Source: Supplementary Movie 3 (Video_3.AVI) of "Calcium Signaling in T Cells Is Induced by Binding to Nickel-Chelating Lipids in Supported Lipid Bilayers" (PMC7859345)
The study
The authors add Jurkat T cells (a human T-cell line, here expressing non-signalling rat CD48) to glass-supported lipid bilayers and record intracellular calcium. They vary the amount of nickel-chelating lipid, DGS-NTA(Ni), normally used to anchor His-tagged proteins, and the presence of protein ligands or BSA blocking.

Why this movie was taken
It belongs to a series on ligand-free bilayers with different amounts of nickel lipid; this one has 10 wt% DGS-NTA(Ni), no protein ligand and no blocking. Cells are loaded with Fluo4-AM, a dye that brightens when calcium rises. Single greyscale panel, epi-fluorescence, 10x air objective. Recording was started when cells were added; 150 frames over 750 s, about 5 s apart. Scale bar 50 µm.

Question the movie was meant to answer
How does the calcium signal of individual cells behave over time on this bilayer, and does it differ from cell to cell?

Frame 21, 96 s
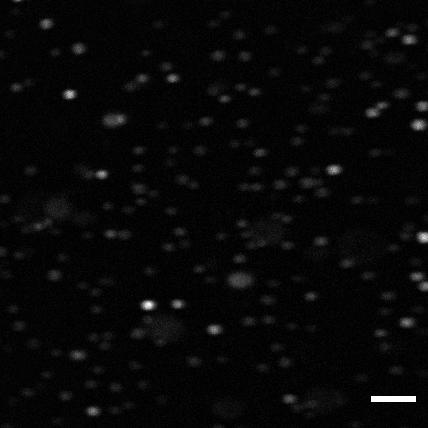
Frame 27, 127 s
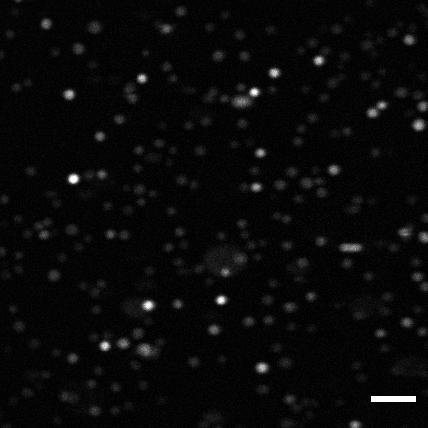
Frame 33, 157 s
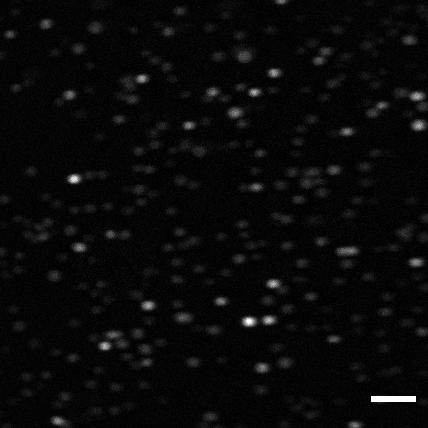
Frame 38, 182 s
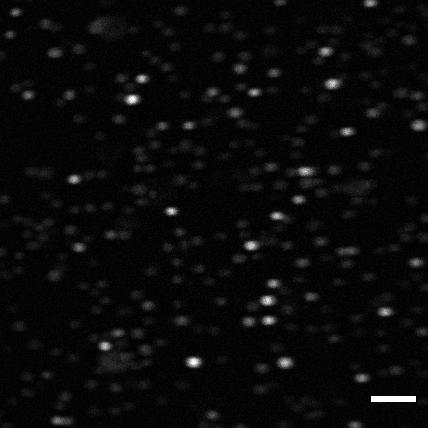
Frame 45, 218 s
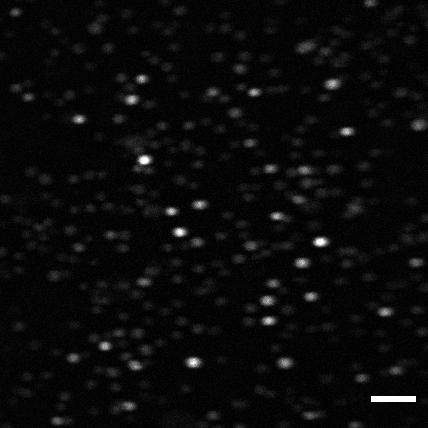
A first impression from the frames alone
Firing propensity falls with time, in cells already settled and in later arrivals. Seen and counted in the notes: new starts fall from about 33 to 20 per 50 s while cells roughly double; among long-present cells the rate falls from about 0.11 to below 0.04 per cell per minute; late arrivals respond less (about 14% against 5% within 100 s). Because newly landed cells are also less responsive, adaptation after contact cannot be the whole explanation. Inference: the surface may become passivated by cell-shed or medium protein (in effect self-blocking), or suspended cells may change, or crowding may limit contact. Bleaching or focus drift could reduce detection.

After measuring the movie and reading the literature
T cells landing later fire less soon
In one movie of T cells on a nickel-lipid bilayer, 56 of 181 cells that landed in the first 200 seconds fired a calcium signal within 200 seconds of landing, against 14 of 197 cells that landed after 300 seconds, and settled cells also fired less as time passed; the cause is untested.

The cause is untested. Fresh cells on a used bilayer and a light-dose control cannot be had from these movies, and the BSA-blocked movies were not opened.

What is seen is firm in Movie 3. T cells dropped onto a bilayer with nickel lipid and no protein ligand fire calcium transients, and this wanes both in settled cells and in later arrivals. Scoring with the authors' 2.5-fold rule, I found 0.12-0.15 onsets per cell per minute early and 0.036 at the end. Cells landed before 150 s fell from 54 onsets (0.140) to 11 (0.025) per 150 s bin. Of cells landing at 20-200 s, 56/181 fired within 200 s; of those landing at 300-550 s, 14/197. The late/early rate ratio was 0.20, CI 0.10-0.34.

One result narrows this. Late landers still followed at 200-400 s of age fire at 0.050 and 0.084 per minute, approaching early landers (0.151, 0.111). Late cells are slower, and perhaps not permanently silent.

Poor scoring is unlikely: injected events were recovered in 462/486 trials in late cells and peaks did not shrink. The templates were accepted events, so this does not test very weak signals.

Two of four other distinct movies repeat it clearly: Movie 2 (33/133 to 5/165) and Movie 1/8 (23/71 to 11/160). Video_8 is the same file as Video_1, so its condition is uncertain. Two are borderline: CD2 on nickel lipid (18/39 to 19/80) and OKT3 glass (63/70 to 82/104).

Adaptation after contact alone does not suffice, because late cells begin at 0.029 per minute where early cells begin at 0.117. Self-blocking of the bilayer fits the known effect of BSA and the stronger fall on ligand-free surfaces. Against it, OKT3 landers slow too, with a similar odds ratio (0.76 against 0.72 per 100 s), and elapsed time fits Movie 3 slightly better than landing time. A shared change acting equally on all cells is opposed by early landers outfiring late ones at 400-550 s in Movies 3 and 2, but not in Movie 1/8, nor at 550-750 s in Movies 2 and 1/8. I put a cell-side or sample-wide cause at 50% and self-blocking at 25%.

The paper pools the first 150 landers and plots nothing against landing time in the figures viewed. What is left as new is that dependence: 82, 61, 29 and 10 of successive groups of 150 fired in Movie 3, with shorter follow-up for later groups.

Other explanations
1. Surface self-blocking by cell-shed or carried-over protein (about 25%, untested). For: BSA pre-blocking cuts signalling to 11% (source paper); the late/early ratio is lower in Movie 3 (0.20), Movie 2 (0.11) and Movie 1/8 (0.15) than with CD2 (0.46) or OKT3 (0.63). Against: OKT3 cells slow too; CD2 on the same 10% Ni falls less; late Movie 3 landers recover toward the early rate at 300-400 s of age; no local effect of neighbours; cells were washed three times into protein-free buffer; position jitter unchanged, a weak test.
2. Adaptation or depletion after contact alone (about 5% as the whole cause). Never-fired early Movie 3 cells hold 0.117-0.151 per min to 400 s and then 0.031, while late cells start at 0.029. It does contribute to the settled-cell decline.
3. Same elapsed-time effect on every cell, including light. Counted inside the best explanation because the fits cannot separate it. Against it as the sole cause: at 400-550 s early against late landers gave 25/3220 and 3/1344 onsets per cell-frame in Movie 3, 13/3050 and 1/1183 in Movie 2. But Movie 1/8 shows no difference (5/1655, 4/969), and at 550-750 s the gap is gone or reversed in Movies 2 and 1/8.
4. Crowding (about 7%). Neighbour term in Movie 3 OR 1.10, z=1.3; Movie 6 shows a weak reduction (z=-2.1).
5. Detection, focus or track fragmentation (about 5%). Against: checks. The remaining 8% is unassigned.

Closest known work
Nearest: PMC7859345 (source, opened). Same cells and surfaces, fraction and delay in the first 150 landers, BSA blocking. Left as new: dependence of firing on landing time, and the behaviour of landers after the first 150.
PMC5511169 CalQuo2 (opened, passages): Jurkat cells landing on coated or nonspecific glass; landing-to-flux time and oscillations; the passages read pool all landers.
PMC4643230 CalQuo (opened, passages): aligns each cell to its landing; no landing-cohort comparison in the passages read.
PMC7820804 soft bilayers (opened, passages): fraction, delay, multiple peaks; nothing on landing order in the passages read.
PMC3784497 and PMC6616386: not opened, abstract openings only (heterogeneous T-cell calcium responses; adsorbed protein inhibiting crystal-induced cell responses).
Ponjavic 2018 was searched for and not found, so the search is incomplete.

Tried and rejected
Detection loss as the cause (injection, thresholds; partly circular because templates were accepted events). Local crowding. Cell size or dye load as the main cause, except perhaps for the latest landers. Looser attachment by jitter: no difference, near pixel noise. Exhausted calcium stores, since the listed buffer has no calcium: amplitude and duration barely change on nickel lipid, though OKT3 events shorten from 142 to 110 s. Separating cells landed from elapsed time: collinear, unresolved. Video_8 as a separate control: duplicate of Video_1.

